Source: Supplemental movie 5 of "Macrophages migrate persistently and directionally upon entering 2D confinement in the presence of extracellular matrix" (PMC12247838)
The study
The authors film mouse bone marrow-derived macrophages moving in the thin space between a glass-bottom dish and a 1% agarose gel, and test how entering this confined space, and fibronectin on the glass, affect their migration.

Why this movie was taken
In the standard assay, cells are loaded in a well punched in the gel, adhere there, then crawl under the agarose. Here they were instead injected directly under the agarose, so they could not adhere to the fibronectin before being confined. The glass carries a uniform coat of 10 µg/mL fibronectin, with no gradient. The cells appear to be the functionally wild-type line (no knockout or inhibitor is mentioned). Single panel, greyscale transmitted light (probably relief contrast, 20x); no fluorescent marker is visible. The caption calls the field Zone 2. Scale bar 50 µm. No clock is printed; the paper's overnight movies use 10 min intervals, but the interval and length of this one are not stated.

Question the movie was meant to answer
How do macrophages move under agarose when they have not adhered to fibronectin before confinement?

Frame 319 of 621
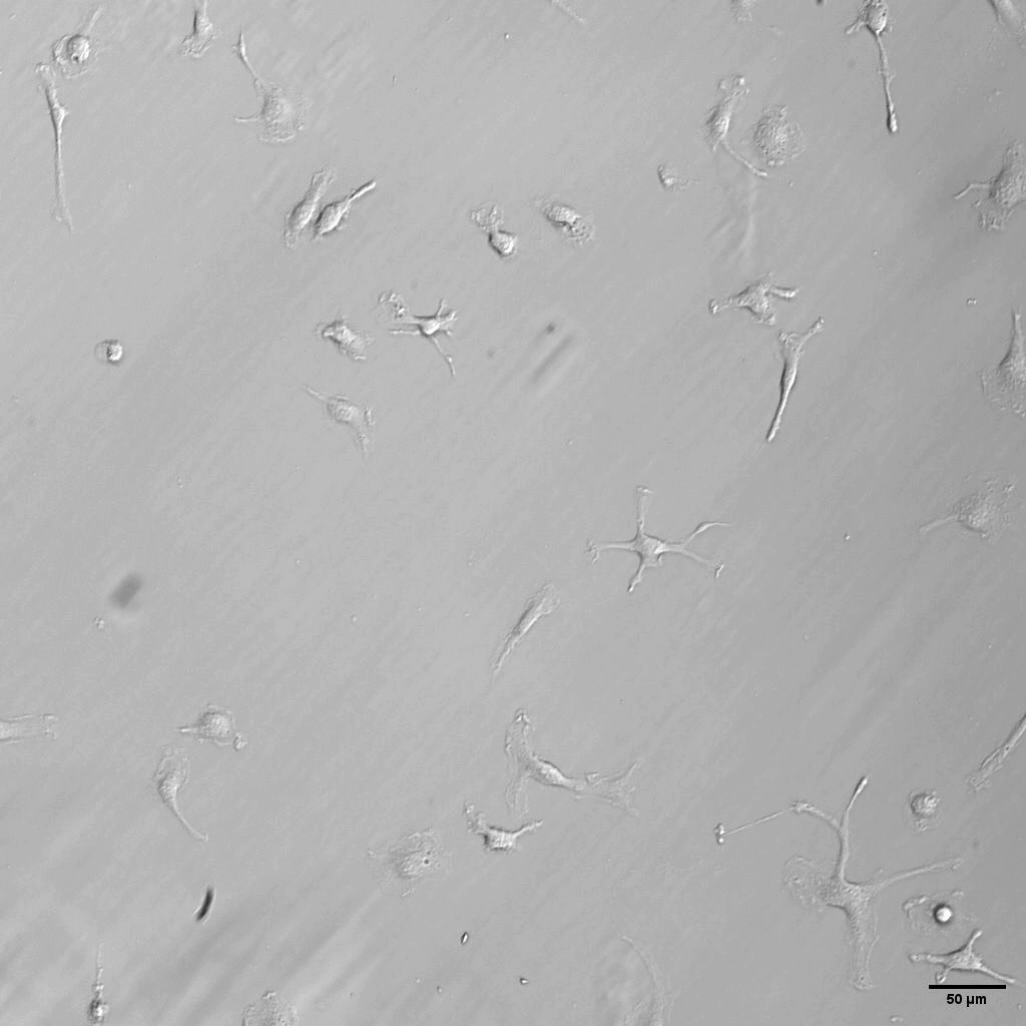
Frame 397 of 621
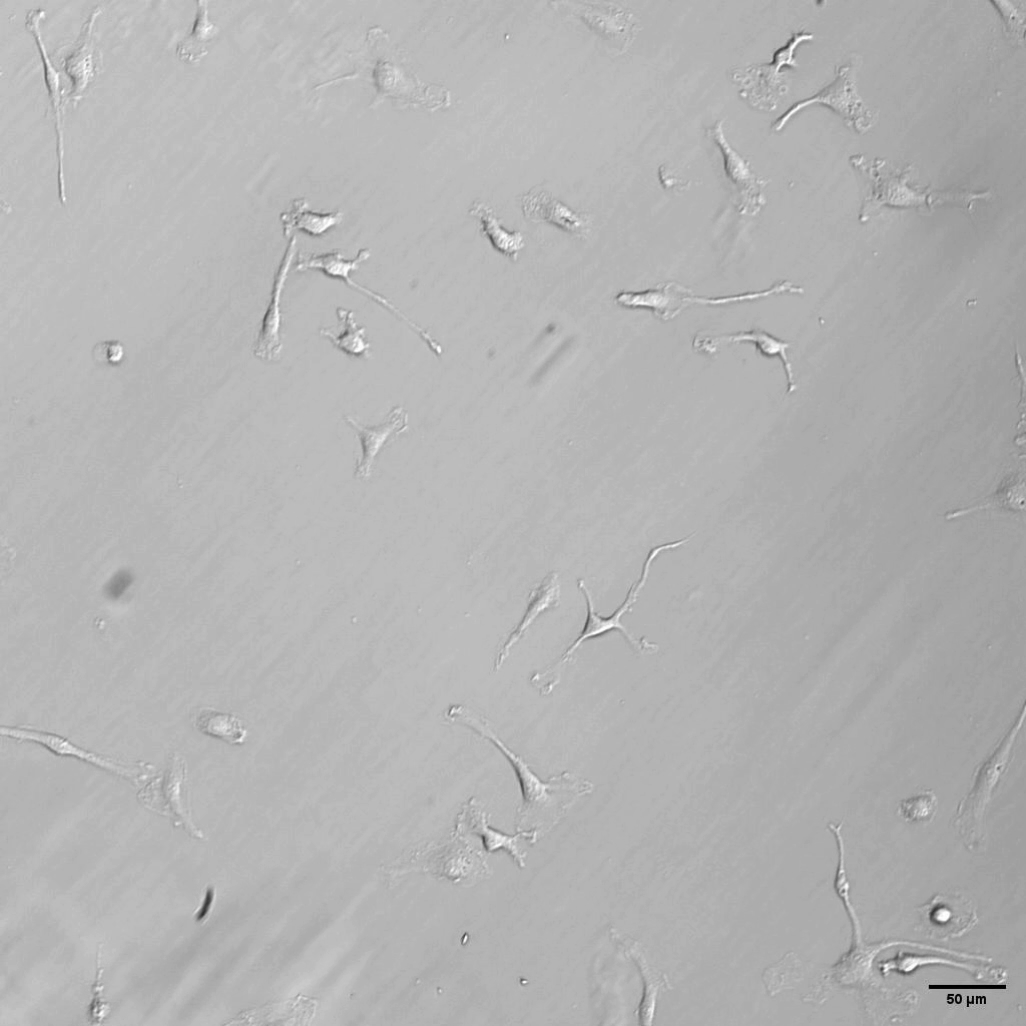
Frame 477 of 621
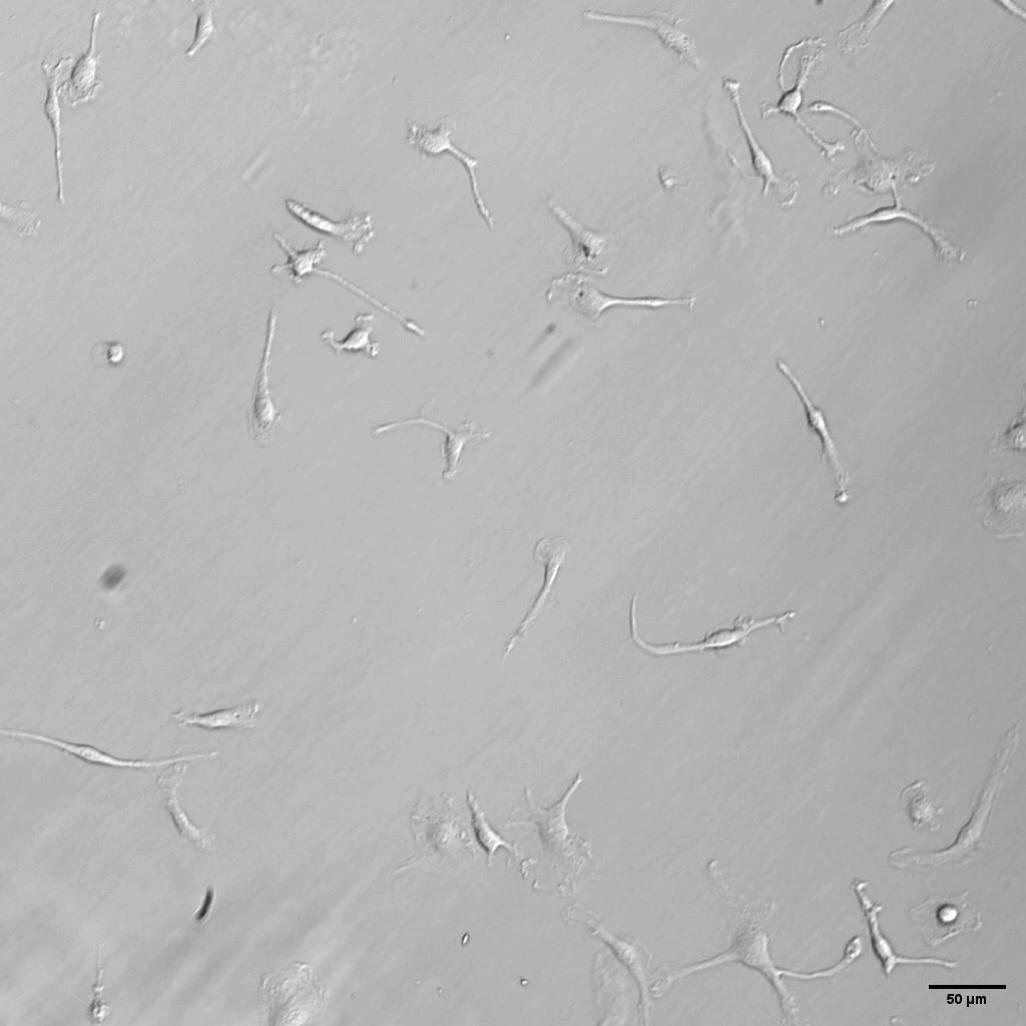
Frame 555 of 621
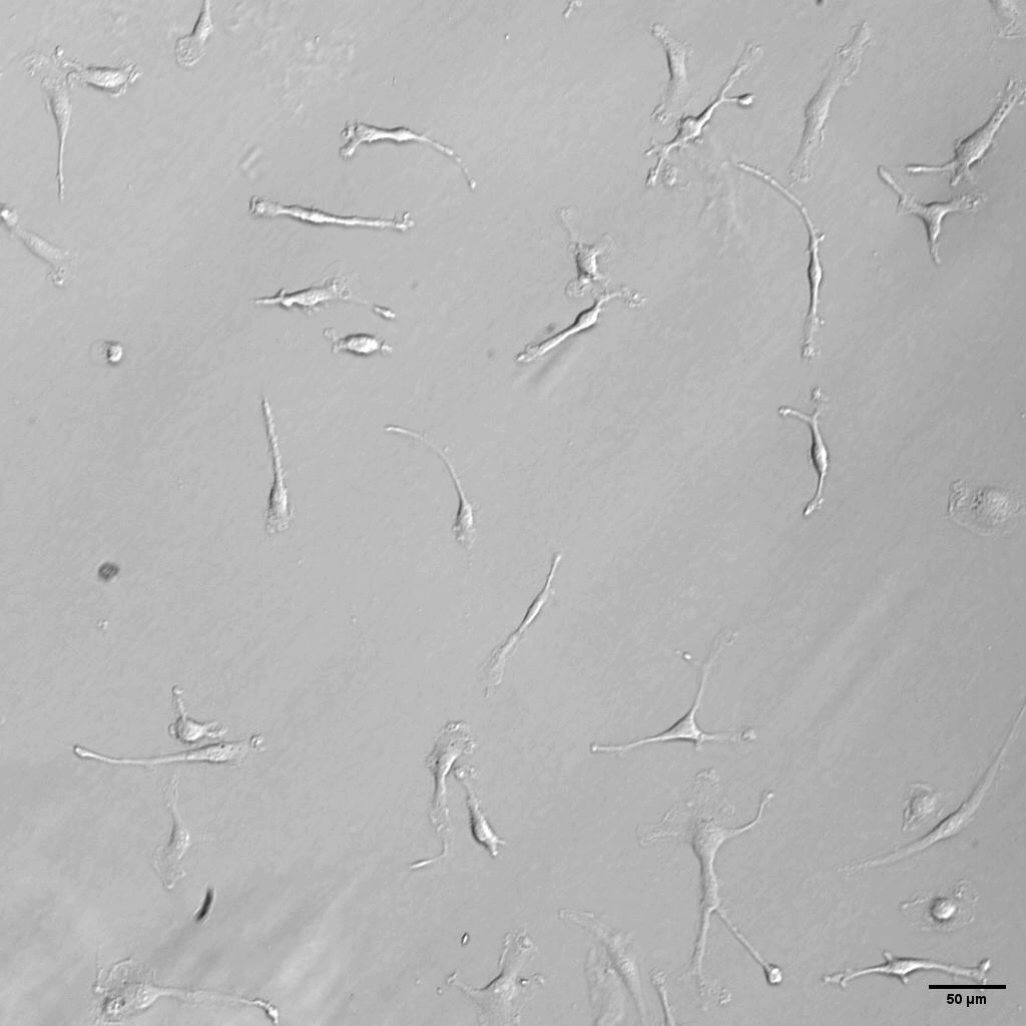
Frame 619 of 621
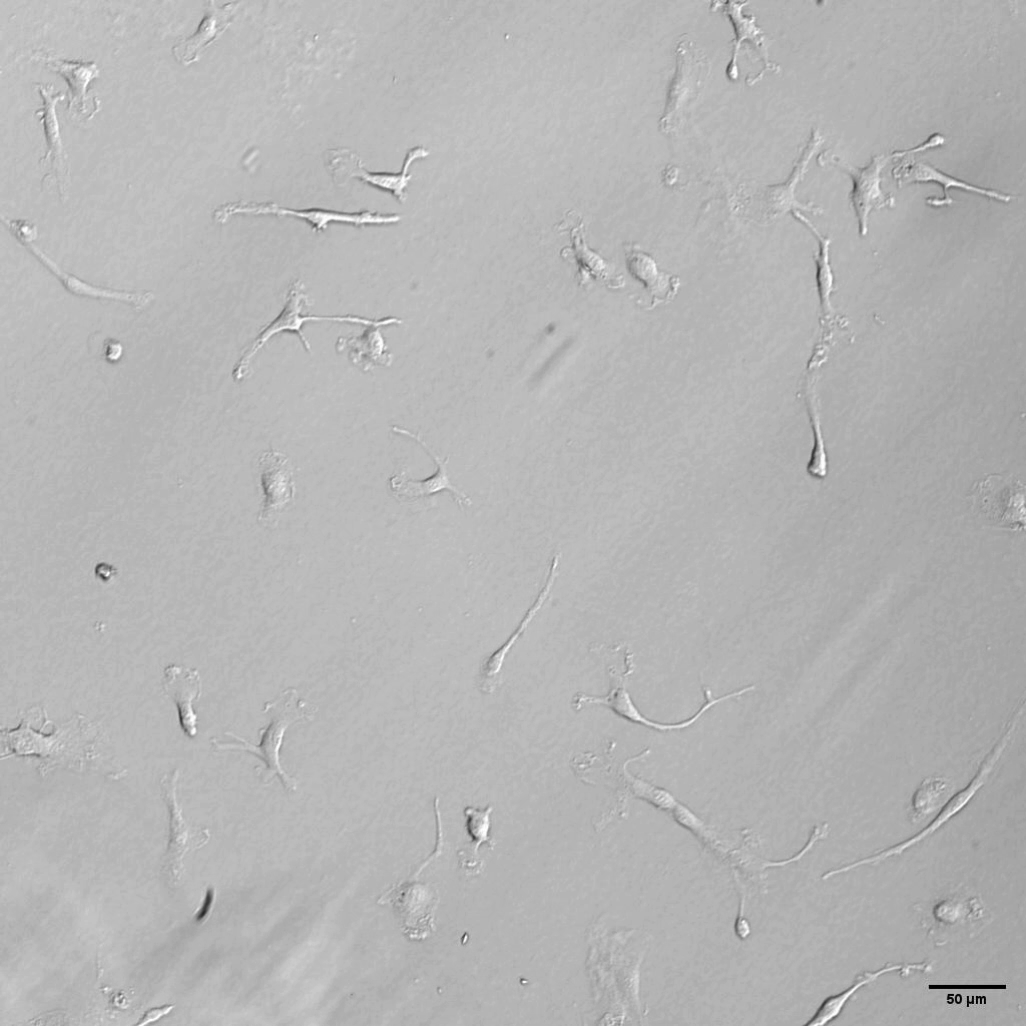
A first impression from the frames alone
A sharp bend persists in a tail after the body turns away. At frame 477 the tail keeps a corner where a side arm had branched, although tension should straighten a tail held only at its tip. According to the earlier notes, the remaining arm ends close to this corner after the distal stretch withdraws. This suggests discrete anchors along the tail, so its shape records an earlier turn. The bend and hold are seen; integrin anchorage rather than friction is inference.

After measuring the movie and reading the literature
Bent macrophage tail stays pinned near side branch
As one macrophage crawls away under the gel, its trailing tail keeps a sharp bend at one spot for well over an hour while a small side branch is still attached there, and within a few images of the branch disappearing the bend rounds off and is lost.

A tail pulled by a crawling cell and attached only at its tip should straighten. The first reader saw a macrophage tail keep a corner and proposed discrete anchors. Those anchors are untested: the movie has no adhesion marker, cut or integrin block, and no controlled comparison without fibronectin.

The corner itself is real, in the one cell followed. The file repeats each image about four times, leaving 145 distinct images, about 24 h if the paper's 10-min interval applies. On gridded views the corner stays within about 5 um from frame 439 to 481, 11 images or roughly 100 min, while the free tip draws back. An immobile rounded cell shifts by at most a pixel, so drift does not explain it.

But the tail was not held only at its tip. A side arm or spur is visible at the corner in about 10 of those 11 images, re-extends strongly at 457, and is last seen at 481. Three arms under tension naturally meet at an angle, so this hold needs no anchor beneath the tail itself. With the spur gone, the corner rounds at 487-495, and total turn falls from about 90 degrees to about 10 by 499-503. The remaining end lies about 6 um from the old corner, but slides toward the body and retracts by 551; the body is nearly stationary for much of that time, so the pause is weak evidence of anchorage.

Of five branch-site events looked at in two movies, a bend clearly outlasted its visible arm in one: the same cell at 379-405, rounded, for seven images. The focal bend did so for three images. The other three keep their arms and cannot test it. A three-armed cell on uncoated glass also keeps its third arm for several images, so nothing here points to fibronectin.

My reading is a tensioned branched tail attached mainly through its side arm, with residual attachment or drag that yields over a few images. Discrete anchors under the tail and gel-glass friction cannot be separated.

The paper's plot of this experiment, Supplemental Fig. 3A, shows direction, speed, persistence and distance. Supplemental Fig. 1B pictures a macrophage under agarose with a right-angled tail and a spur, uncommented. Figures 2 and 3 and some supplement pages were not opened. Retraction fibres are already known to be anchored at tips and along their length, with integrin foci at branch points. This is a modest new case of a known kind. Paxillin imaging, faster frames at spur loss, and cutting the tail beside the bend would decide it.

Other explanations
1. Side arm alone balances tension (no attachment under the tail): explains 421-481 in full and fits the loss of the bend after the spur. Against: the bend at 379-405 with no arm resolved, though a thin arm may be invisible here, as at frame 477. About 0.35 as the sole cause.
2. Distributed friction or squeezing between gel and glass, after the spur is lost: fits rounding, creep and slow slip. Does not by itself predict a corner at the branch site. About 0.4 as the mechanism after spur loss; overlaps the best explanation.
3. Stiff cytoskeleton freezes the bent shape: a free bent tail should travel with the cell; the bend stays in place and then opens. About 0.1.
4. Caught on gel imprint or debris: none visible at the bend. The out-of-focus blob moves 12 px up while the bend moves a few px down and right, which argues against attachment to the gel only if the blob reports the gel (assumed). About 0.08.
5. Drift or repeated frames: repeats collapsed, drift 0-1 px. Rejected.

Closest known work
Nearest, PMC11900186 (opened by keyword): retraction fibres are anchored to the substrate at their tips and at discrete locations along their length, and branch at three-way junctions. Same: branched trailing structure held at sites along it. Differs: membrane nanotubes about 100 nm thick, not the thick cytoplasmic tail of a confined macrophage. Left as new: only the persistence and rounding of a bend at a side-arm site in such a tail, in one cell.
PMC10397319 (opened by keyword): integrin foci at ends or branch points of retraction fibres precede migrasomes. Same: branch point as adhesion site. Differs: migrasome formation, no bend in a tail.
PMC5674152 (search opening only): migrasomes on tips or intersections of retraction fibres; integrin-ECM pairing.
PMC7265309 (search opening only): migrating dendritic cells retract competing protrusions to avoid entanglement; microtubule control, not bends.
Five searches of titles and abstracts returned no paper on a persistent bend in a macrophage tail at a branch.

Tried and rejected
First drift check used misplaced boxes (sheet header offset forgotten); redone in a check. A phase-correlation box mixed background texture and a cell; not used. A check script ran out of memory. A small dot at about (621,701) matched weakly (0.5-0.8); not relied on. Automatic corner finding put the maximum turn at the tip in 435 and 443 and at the body junction in 465, so positions are by eye from the grids. Its 487-491 total turn (89-95 deg) did not fall at once after spur loss: the bend rounded before it opened. No count of bends per cell or condition; fibronectin dependence is untested.

